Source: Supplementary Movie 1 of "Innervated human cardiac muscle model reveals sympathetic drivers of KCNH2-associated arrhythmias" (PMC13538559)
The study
The authors build innervated engineered human myocardium (iEHM) from human induced pluripotent stem cells. A sympathetic neuronal organoid about 40 days old is placed in the centre of a 4-week-old ring of engineered heart muscle (cardiomyocytes and human foreskin fibroblasts in collagen), between its two arms, and the two are left to fuse. They use the tissue to study how neurons and heart muscle interact.

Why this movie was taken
It is part of the basic description of the fused tissue early after assembly. The frames are labelled 'iEHM day 8 after fusion'. Three pale, elongated tissues appear in one field, in what looks like ordinary low-magnification light imaging with no fluorescent marker. The muscle is kept on flexible holders in culture. No drug, light stimulation or electrical pacing is mentioned. The cell line is not stated for this movie. The printed clock runs from 0.0 to 31.6 s, about 0.08 s between distinct frames. No scale bar is visible.

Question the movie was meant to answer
How do the tissues behave on their own about a week after fusion, and does having the neuronal organoid attached affect the muscle?

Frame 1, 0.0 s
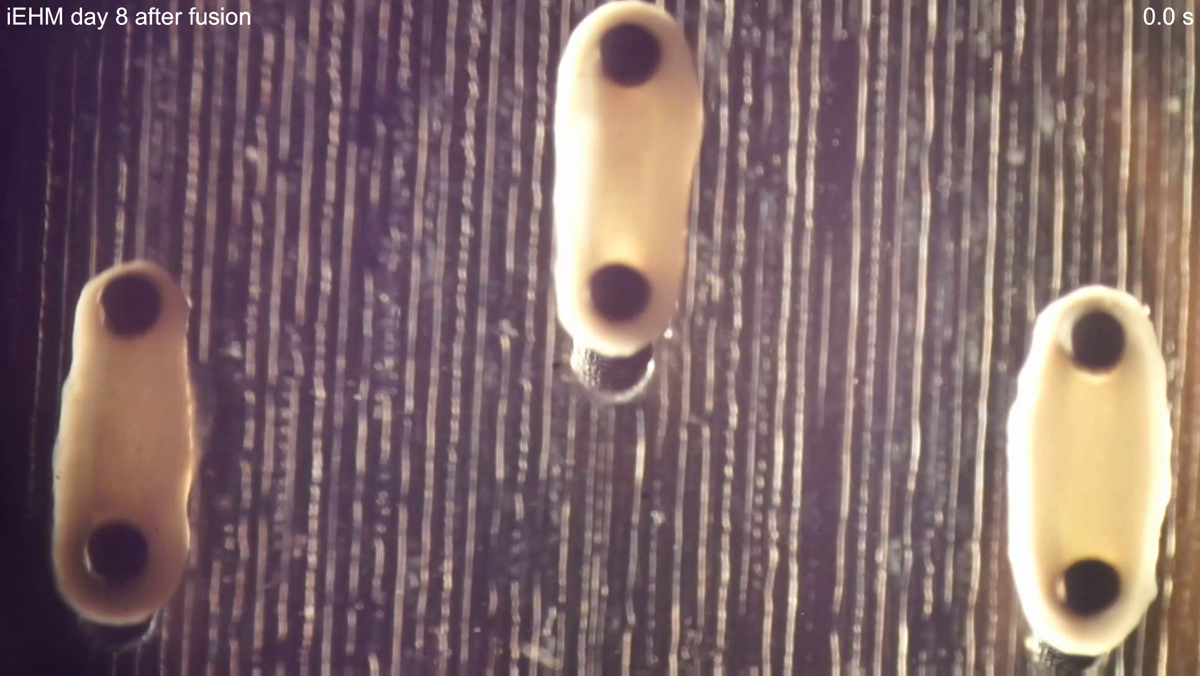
Each of these three tissues is a ring of engineered human heart muscle looped around two flexible posts (the dark discs), with a sympathetic neuronal organoid placed between its arms eight days earlier. Fibroblasts compact the collagen and hold the tissue under tension, and the cardiomyocytes pull against the posts. In similar engineered muscle, immature iPSC-derived cardiomyocytes fire spontaneously, and gap junctions spread the action potential. Calcium then enters and triggers further release from internal stores, and the whole ring shortens, bending the posts, which act as a spring and re-stretch it. Sympathetic neurons can release noradrenaline, which acts through β-adrenergic receptors to speed and strengthen the beat, but axons need time to grow in, so functional control at day 8 is an open question. With no pacing or drug mentioned, the movie tests whether the fused muscle still beats, how regularly, and whether the whole tissue moves together.

In this frame each tissue is a compact, smooth-edged body drawn snugly around both posts. No gap remains between the arms, consistent with the organoid filling the centre and adhering to the muscle, although unlabelled light cannot separate neurons from muscle. One still cannot show whether the tissues are contracted or relaxed, and no organoid-free ring is evident for comparison.

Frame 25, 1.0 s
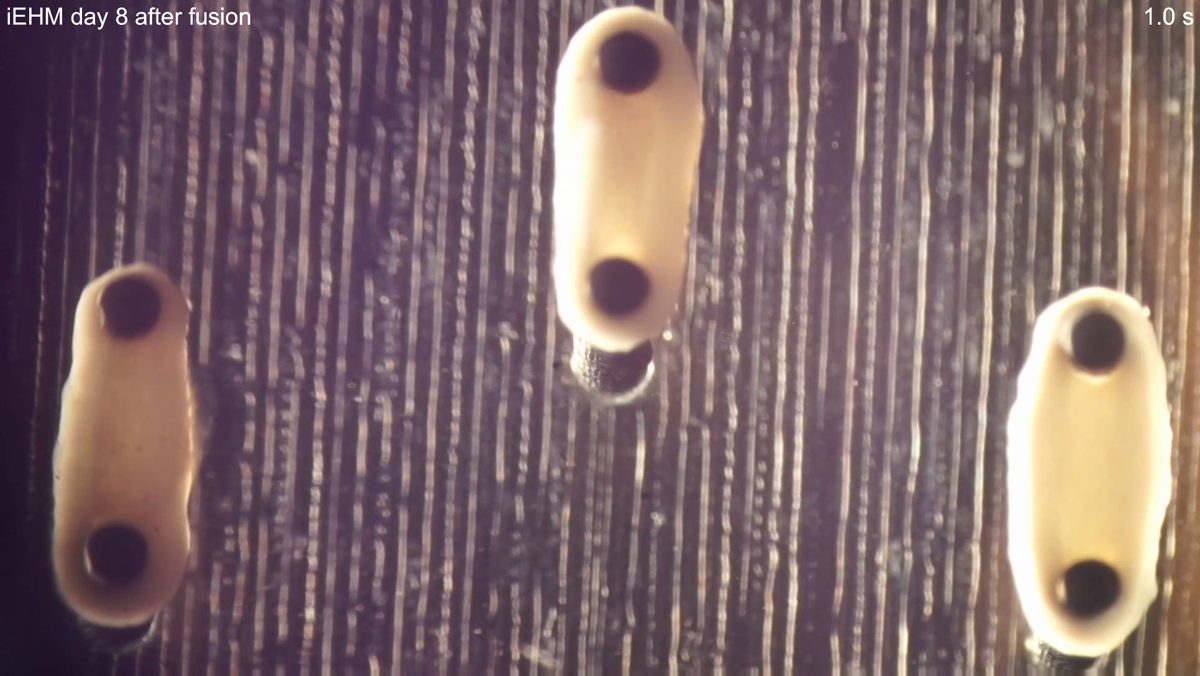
The left ring's cardiomyocytes fire first and the middle ring's follow, with no pacing mentioned. The left ring's two posts are drawn together by about 3% between 0.6 and 0.75 s and are almost fully apart again by 1.0 s, so this muscle completes a whole beat in about 0.4 s. The middle ring's posts hold their spacing until about 0.8 s, then bend toward each other by nearly 6% by 1.0 s. Stage drift would carry both ends the same way, so both events are active shortening, and both rings were relaxed at 0.0 s.

Each ring draws in both ends within about 0.2 s. That suggests an electrical wave spreads through much of the ring and the resulting calcium release recruits many cells nearly together. The left ring's bent posts have probably helped re-stretch its muscle, while the middle ring's are still loaded.

The right ring stays at rest. The middle ring starts shortening only as the left one begins to relax, so the tissues do not contract as one, probably because each has its own pacemaking cells. One beat each cannot show a rhythm or any neuronal influence.

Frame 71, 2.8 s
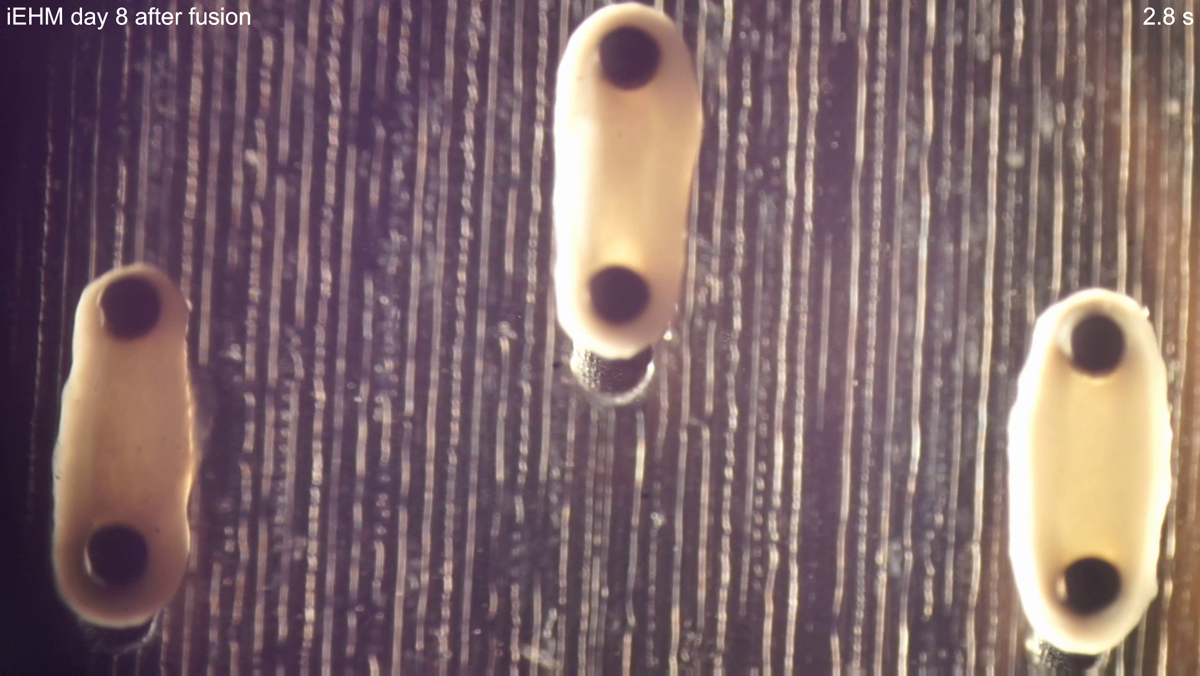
The middle ring's muscle peaks, relaxes and then rests. It shortens to about 7% just after 1.0 s and has nearly regained its length by 1.3 s. In cardiomyocytes, relaxation follows calcium removal, mainly by SERCA back into internal stores and by sodium-calcium exchange out of the cell. As cross-bridges release, the bent posts probably supply the pull that lengthens the ring. It then stays stretched through 2.8 s, its pacemaking cells presumably still depolarising slowly toward threshold.

The left ring beats a second time meanwhile. Its posts draw in by roughly 2 to 3%, peaking near 1.84 s, and recover by about 2.0 s. Its two beats are 1.1 s apart, already faster than the middle ring can be firing.

The right ring begins its first contraction at about 2.7 s, and by 2.8 s both posts are drawn inward by about 2.5%, while the other two tissues rest. Three rings firing at three different moments point to separate pacemakers. Unsynchronised beating alone cannot reveal neuronal input.

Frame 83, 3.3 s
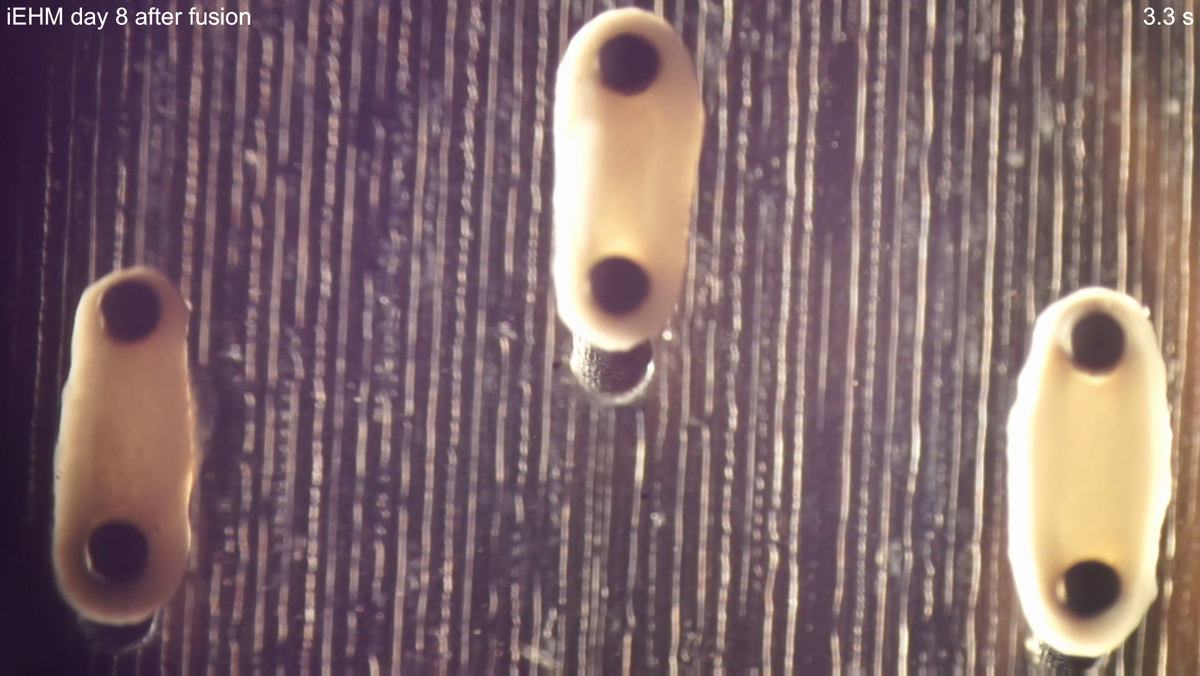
The right ring completes its beat and the middle and left rings then fire almost together, again without pacing. The right ring's posts reach about 4% shortening at 2.9 s and are nearly apart again by 3.1 s, so its muscle contracts and relaxes as quickly as the others.

The middle ring's posts hold their spacing until about 3.1 s, then draw together, and by 3.3 s that ring is roughly 7% shorter. Its two onsets, near 0.85 and 3.1 s, are about 2.2 to 2.3 s apart, though one interval cannot establish a rhythm. The long rest and sudden shortening fit slow pacemaker depolarisation to threshold, then rapid spread through gap junctions.

The left ring shortens by about 3% over nearly the same moments. This is its third beat, about 1.5 s after the second where the previous interval was 1.1 s, so its pacemaker is faster but not clocklike. It already beat twice out of step with the middle ring, so this overlap may be chance and does not show neuronal control.

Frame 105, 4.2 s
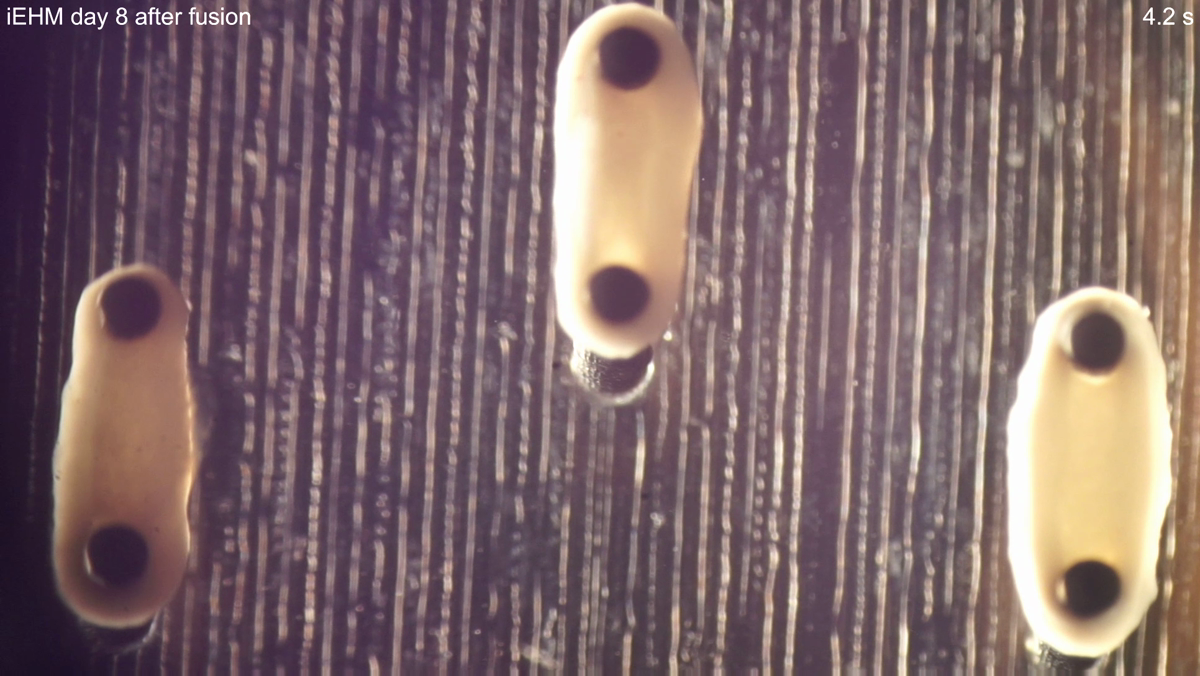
The middle ring's cardiomyocytes relax, then fire again early, making a couplet. The posts are almost fully apart by 3.5 to 3.6 s, begin to close again just before 3.7 s, reach about 5% shortening near 3.85 s and return to rest by 4.2 s. The second contraction starts less than 0.6 s after the first, so this ring's rhythm is not steady.

The early beat is clearly smaller than the roughly 7% one before it, although the muscle had regained nearly all its length first. In heart muscle, calcium release recovers incompletely after a short interval, which could weaken it. A triggered afterdepolarisation, a re-entering wave or a second pacemaking site could each produce such a couplet. Noradrenaline can also promote extra beats, but nothing here shows its release.

The left ring re-lengthens by about 3% by 3.5 s and then rests, and the right ring also rests, so the extra beat belongs to the middle tissue alone.

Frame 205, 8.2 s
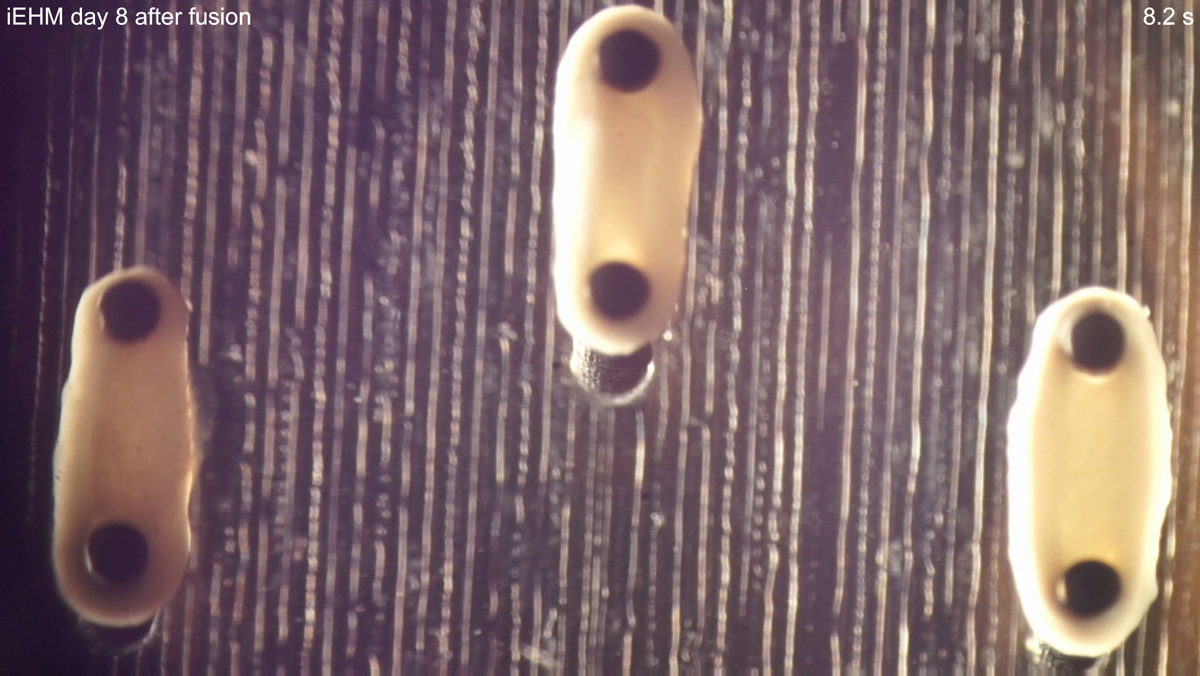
The middle ring pauses after its couplet, then begins to contract at 8.1 to 8.2 s, when its posts are about 3% closer. It makes no beat in between, so about 4.4 s separate this contraction from the early one, roughly twice its first interval. In heart muscle an extra beat often resets a pacemaker and delays the next one, which would fit, though the pause could also be an ordinary swing of an unstable pacemaker.

The left ring keeps beating through this pause, shortening by about 3% at 4.5, 5.8, 6.9 and 8.1 s. It is firing roughly every 1.1 to 1.4 s, and at 8.2 s it is already relaxing as the middle ring starts.

The right ring fires once, at 7.1 s: both posts move inward and their spacing falls by about 3.5%, then recovers within about 0.3 s. That is 4.2 s after its beat at 2.9 s. The three tissues, seen in one field, therefore run at quite different rates, so whatever sets the timing lies mainly within each tissue. Neuronal influence remains untested.

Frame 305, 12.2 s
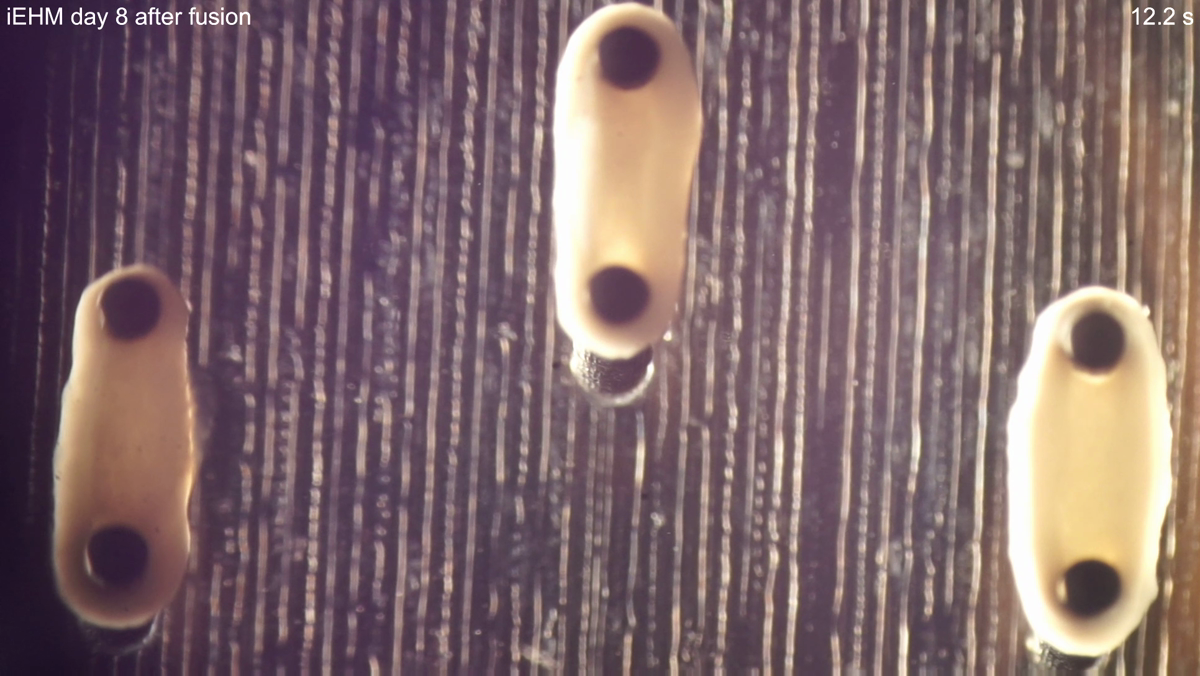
All three rings beat in this interval, each on its own schedule and still with no pacing mentioned. The middle ring reaches nearly 7% shortening at 8.3 s and is back at rest by about 8.6 s, then contracts again by nearly 7% at 11.0 s. These beats are 2.7 s apart, longer than its first interval and shorter than the pause before 8.2 s, so its rhythm is uneven. Both beats are as large as the full ones earlier, so the cells release enough calcium for a full contraction after either interval.

The left ring finishes the beat it was in at 8.2 s and fires at about 9.0, 10.1 and 11.2 s, now close to one beat every 1.1 s, and is starting another at 12.2 s.

The right ring shortens by nearly 4% at 11.3 s, 4.2 s after its previous beat. Two intervals of 4.2 s suggest that its pacemaker, although slow, is regular. The near-coincidence of all three around 11 s is a passing overlap of different rhythms: the middle ring peaks first, about 0.3 s before the right. Neuronal input remains untested.

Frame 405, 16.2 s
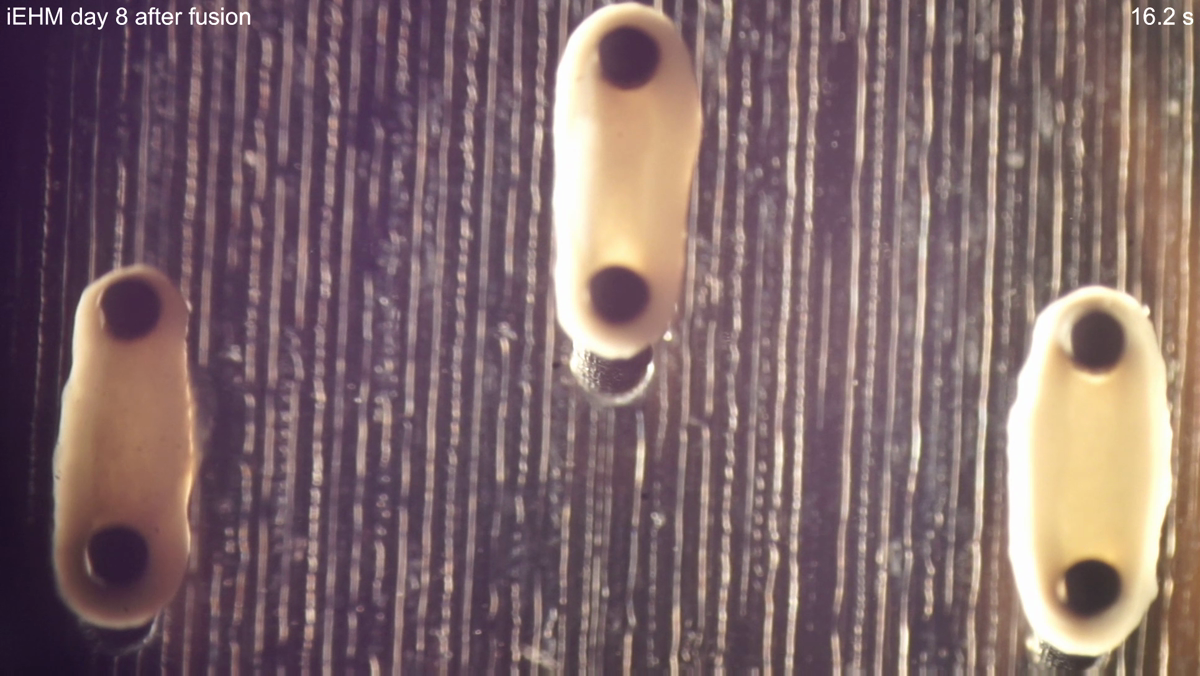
The middle ring's cardiomyocytes fire once and re-lengthen. Both posts are drawn inward by 6 to 7% at 14.2 s and are back near resting distance by about 14.6 s. This beat follows the last by 3.3 s, where the previous gap was 2.7 s, so slow, uneven pacing continues.

The left ring beats four times, at about 12.3, 13.4, 14.5 and 15.8 s, each time shortening by 2 to 4% and recovering within about 0.4 s. Its intervals stay between 1.0 and 1.2 s. The middle ring's single beat falls between two of the left ring's and disturbs neither, so this interval gives no sign that contraction in one tissue drives the other.

The right ring contracts at 15.3 s by about 3.5%, 4.0 s after its last beat, so it too holds its own slow rate. Rates this different among tissues made the same way could reflect the number or maturity of pacemaking cells, and need no neuronal explanation.

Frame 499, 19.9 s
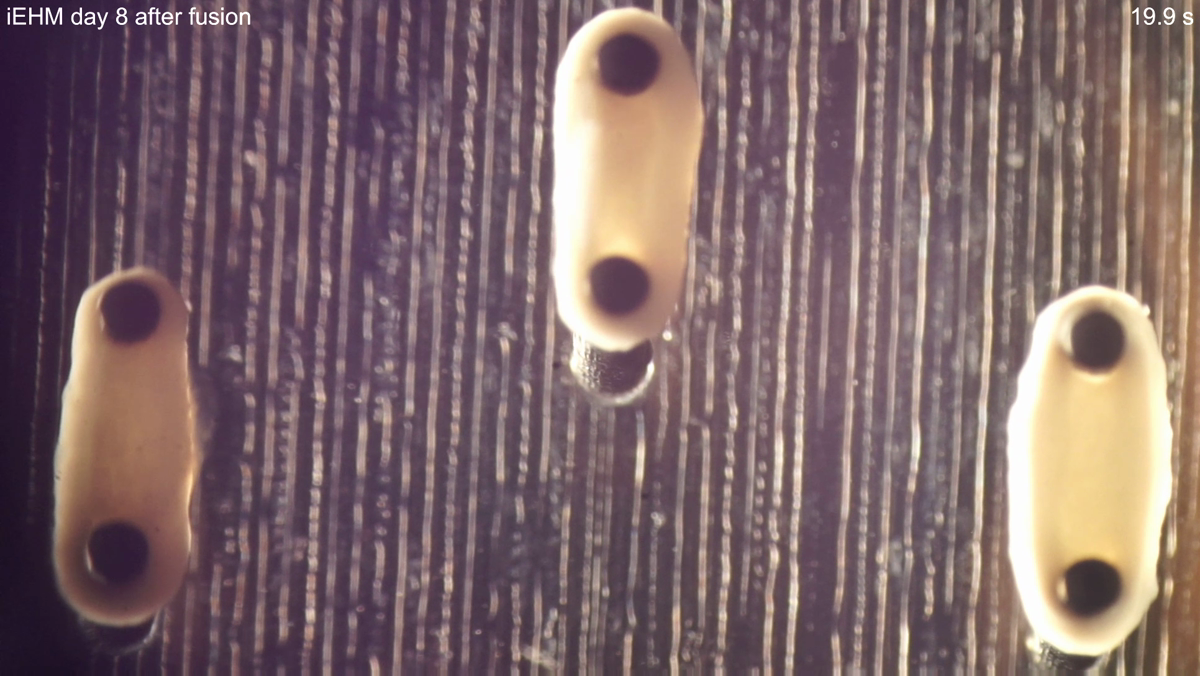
The middle ring's cardiomyocytes beat twice more without pacing. Its posts are drawn inward by about 7% at 17.45 s, are apart again by about 17.7 s, and are pulled in by nearly 7% once more at 19.9 s. The gaps since 8.3 s are 2.7, 3.3, 3.2 and 2.5 s, so it fires about 20 times per minute, somewhat unevenly. Shortening equals the largest seen earlier, so contraction shows no sign of weakening.

The left ring keeps its faster rate, with beats near 16.9, 17.9 and 19.0 s, and at 19.9 s it is contracting again, about 2.5% shorter. It rests while the middle ring contracts at 17.45 s and shortens with it at 19.9 s, as two unequal rhythms sliding past each other would.

The right ring shortens by nearly 4% at 19.45 s, 4.2 s after its previous beat, and is relaxed again by 19.7 s, just before the other two contract. Its steady interval suggests a slow but stable pacemaker. Whether neurons influence any of these rhythms remains untested.

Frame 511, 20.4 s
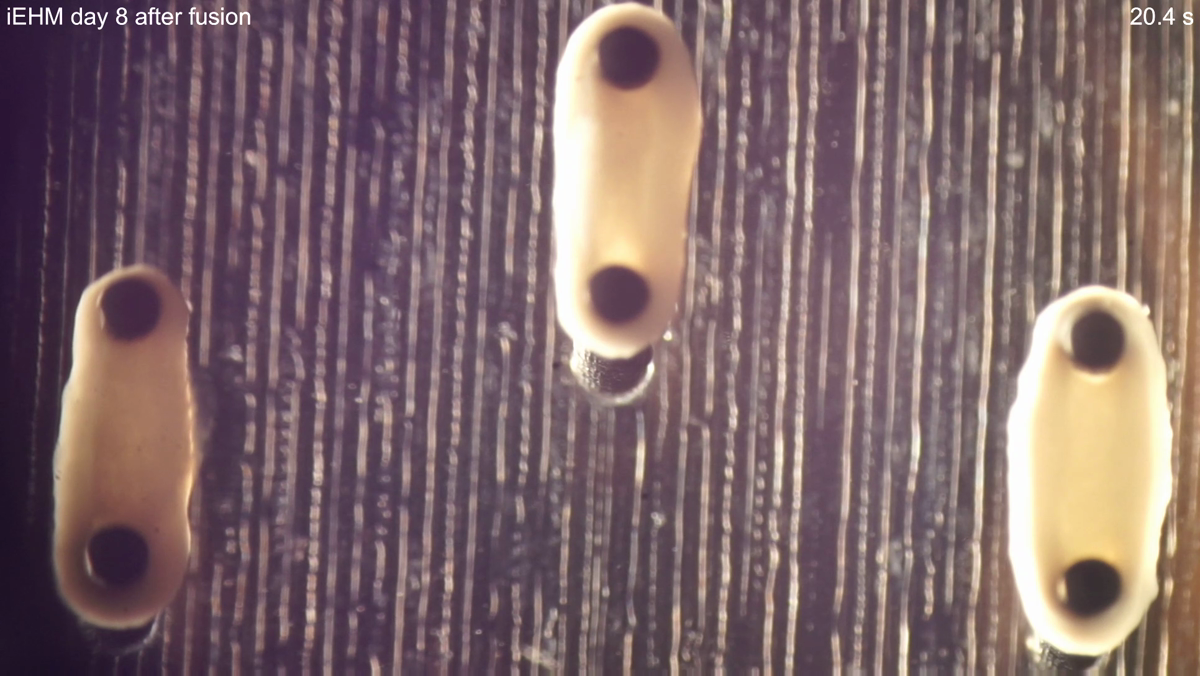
The middle and left rings both relax, their cardiomyocytes clearing calcium and releasing cross-bridges while the bent posts pull the muscle back to length. The middle ring stays short until about 20.0 s, re-lengthens rapidly by 20.2 s, and is nearly stable by 20.4 s with its posts 6 to 7% farther apart. Both posts move outward, so most of this return takes only about 0.2 s. That speed fits cells across the ring relaxing nearly together, helped by elastic recoil, though post movement cannot separate calcium removal from recoil.

The left ring reaches its full shortening of about 3% at 20.0 s and regains its length by about 20.2 s, so this pair of beats ends nearly together. Such an overlap needs no coupling: a ring contracted for about 0.4 s in every 1.1 s will be short at roughly one in three moments, and it rested through the middle ring's beat near 17.4 s.

No early second beat follows in the middle ring by 20.4 s, though this window is too short to exclude one. The right ring, which has just beaten, stays relaxed.

